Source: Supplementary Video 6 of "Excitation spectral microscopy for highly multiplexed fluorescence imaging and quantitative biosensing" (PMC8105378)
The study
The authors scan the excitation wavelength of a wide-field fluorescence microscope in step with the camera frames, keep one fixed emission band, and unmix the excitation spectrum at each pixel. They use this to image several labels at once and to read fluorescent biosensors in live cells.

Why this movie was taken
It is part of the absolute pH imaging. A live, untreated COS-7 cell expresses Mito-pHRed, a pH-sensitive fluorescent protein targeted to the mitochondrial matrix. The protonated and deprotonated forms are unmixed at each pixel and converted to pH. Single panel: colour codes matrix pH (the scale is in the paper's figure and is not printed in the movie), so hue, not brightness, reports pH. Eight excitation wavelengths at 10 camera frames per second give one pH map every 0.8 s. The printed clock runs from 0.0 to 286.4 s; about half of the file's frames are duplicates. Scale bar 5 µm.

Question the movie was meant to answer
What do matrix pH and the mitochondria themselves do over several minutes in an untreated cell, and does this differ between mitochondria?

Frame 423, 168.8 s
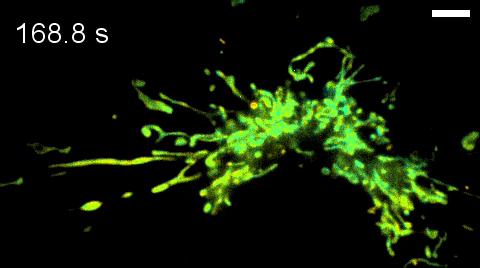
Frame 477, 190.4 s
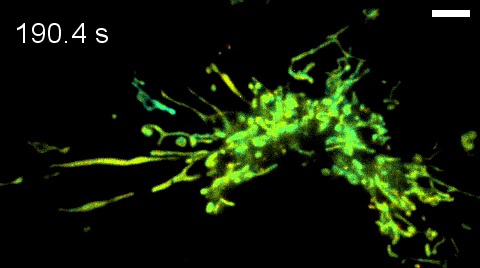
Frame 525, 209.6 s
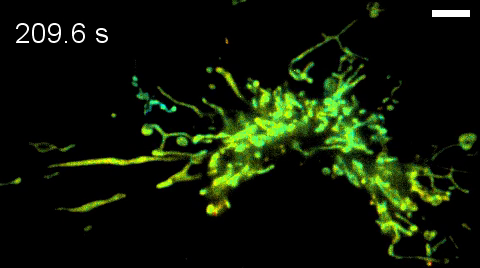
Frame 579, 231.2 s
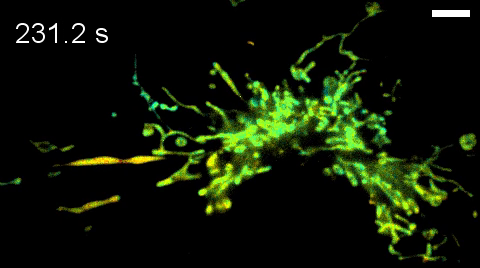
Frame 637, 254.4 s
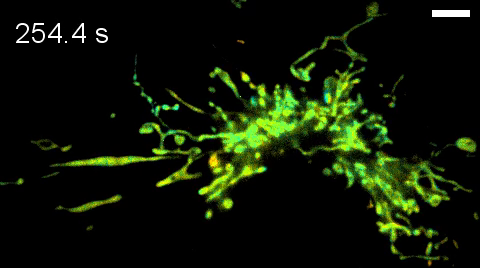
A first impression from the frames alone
Acid-side overshoot far outlasts the alkaline event, giving the mitochondrion a memory of its excursion. Frames: the first mitochondrion passes the network reading from about 170 s, is most distinct by 182 to 190 s and lessens only near 286 s, whereas its alkaline phase lasted about 25 s. The longest tubule passes the network reading from about 256 to 260 s, and the mildly shifted spindle overshoots only mildly. Inference: potential returns quickly while potassium, phosphate or other matrix ions gained or lost during the event re-equilibrate slowly. Overshoot size may scale with excursion size. A lasting rebound could also make the organelle refractory; no second alkaline event is seen in the first mitochondrion.

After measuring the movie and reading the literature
Mitochondrial pH rebound can outlast its alkaline flash
After a mitochondrion's interior briefly turns alkaline it can swing below its starting pH and, in the clearest cases, stay there for one to two minutes, a rebound the authors already described and plotted.

Spontaneous matrix pH flashes are known: the inside of one mitochondrion turns alkaline within seconds as its membrane potential drops, then recovers. The first reader noticed that afterwards the mitochondrion passes its starting pH and stays acid-side for far longer than the flash. The proposed cause (slow potassium or phosphate re-equilibration), and a refractory period, cannot be tested in this movie, which shows neither ions nor potential.

The pixels support the observation in its clearest cases. Mitochondrion 1 flashes at 140 s, re-crosses baseline at 168 s, reaches its acid extreme near 194 s and is still about half displaced at 286 s: 28 s alkaline against at least 118 s acid-side. Its neighbour, part of the same event, follows. A perinuclear region not listed by the reader is alkaline for 35 s and acid-side for 138 s, the only full return seen. The long tubule clearly overshoots, but the movie ends after 34 s, too soon to call it longer than its 33 s alkaline phase. The spindle's dip is within the worst control drift, though the authors' trace shows it. A round body that flashes near 261 s does not clearly overshoot once its earlier baseline is used. So overshoot is clear in 3 of 4 independent events, and longer than the flash in 2 of 4. Supplementary Video 7, another cell, gives 2 of 4 for both; its other two events lie near background drift. A third cell, Fig. S5, is weak or negative.

Dimness or bleaching does not explain the clear cases. Mitochondrion 1 has the same hue in its dim and bright pixels, and whole-cell hue is steady. Of 154 tiles, nine of the ten largest acid shifts lie on mitochondrion 1 or the long tubule; one lies on no known event.

The finding is the authors' own. They write that pH 'overshot to a value ~0.05 lower than the starting pH' and plot these mitochondria to the end, slow recovery included, with a second cell in Fig. S4. Only the comparison of durations and the word 'memory' are added.

Removing common ions left flash kinetics unchanged in permeabilised cells, which does not favour the ionic story. Respiratory rebound, lasting shape change, and, for mitochondrion 1's late recovery, mixing with a neighbour remain open. Scaling with flash size leans on one event. Repeated pH flashes of constant amplitude in single axonal mitochondria, repetitive flashes in HeLa clusters and 1-2 transients per two minutes in astrocytes speak against a general refractory period.

Verdict: real, present in two cells, not universal, and already published in this paper.

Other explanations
1) Dim-signal, background-subtraction or bleaching artefact. For: mitochondrion 1 becomes thin and beaded; dim left object's brighter pixels read 85-98 at 270-287 s (that box reached towards the long tubule, and the narrowed box ends at -4). Against: equal hue in all brightness bins, steady whole-cell hue, reversal in region 4, and a wide, bright tubule that also overshoots. About 4%.
2) Respiratory rebound (after repolarisation ATP synthase or leak exceeds pumping, or substrate is depleted). For: needs no stored ion and fits flashes continuing in ion-free medium. Against: over 100 s is long for it; no data on potential or respiration. About 25%.
3) Persistent shape or membrane change sets a new pH. For: shape changes accompany mitochondrion 1 and the long tubule, and the authors note shape change with the overshoot. Against: the long tubule becomes wide while mitochondrion 1 becomes thin, yet both go acid. Region 4's shape was not measured separately. About 20%.
4) Late recovery of mitochondrion 1 by mixing with the curled neighbour it reaches after about 230 s. For: stem next to the junction moves from 135-146 to 108 while the curl stays 88-91. Against: the more distant top bead also recovers (142 to 116), and continuity is unproven. About 25% as a contributor; compatible with the others.

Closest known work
NEAREST: PMC8105378 (source, opened): the same overshoot in the same mitochondria, stated and plotted. Left as new: only the explicit comparison of durations and the untested memory reading.
PMC4802380 (opened, passages): axonal mitochondria show single, double and multiple pH flashes of constant amplitude; redox stays shifted at least 5 min after multiple events while pH re-equilibrates faster. Nearest 'memory' idea, but in redox, and it speaks against pH refractoriness.
PMC3981180 (opened, passages): OPA1-dependent pH flashes, repetitive in a cluster, kinetics unchanged without ions; no undershoot found in passages read.
PMC3228761 (opened, passages): astrocyte alkaline transients, mean 71 s, 1-2 per 2 min; states transients were always alkaline with no acidic transient; suggests Na+/H+ exchange may act in recovery.
PMC5331265 (opened, passages): Cox8-pHred flashes with potential drops; no undershoot found.
PMC8278022 (opened, passages): transient depolarisations, repeated cycles in isolated mitochondria; could not directly show a pH decrease.
PMC5698270 (abstract only): LETM1 and K+/H+ exchange, not flashes.

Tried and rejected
First boxes were misplaced for several objects and redrawn with an overlay. Exponential fits were dropped because tau changed from 171 to 91 s with the brightness threshold. The round body's automatic overshoot was rejected on its earlier baseline. Brightness and whole-cell drift were tested and rejected in Video 6; in Video 7 event-free drift of +7 to +9 makes two events uncertain. The box 'thin tubule right of mitochondrion 1' was contaminated by mitochondrion 1's own arm and is not used as a control. Tile null. Scaling not robust. Mixing test suggestive only. Searches found no dedicated paper on post-flash undershoot or refractoriness, in open PMC only.

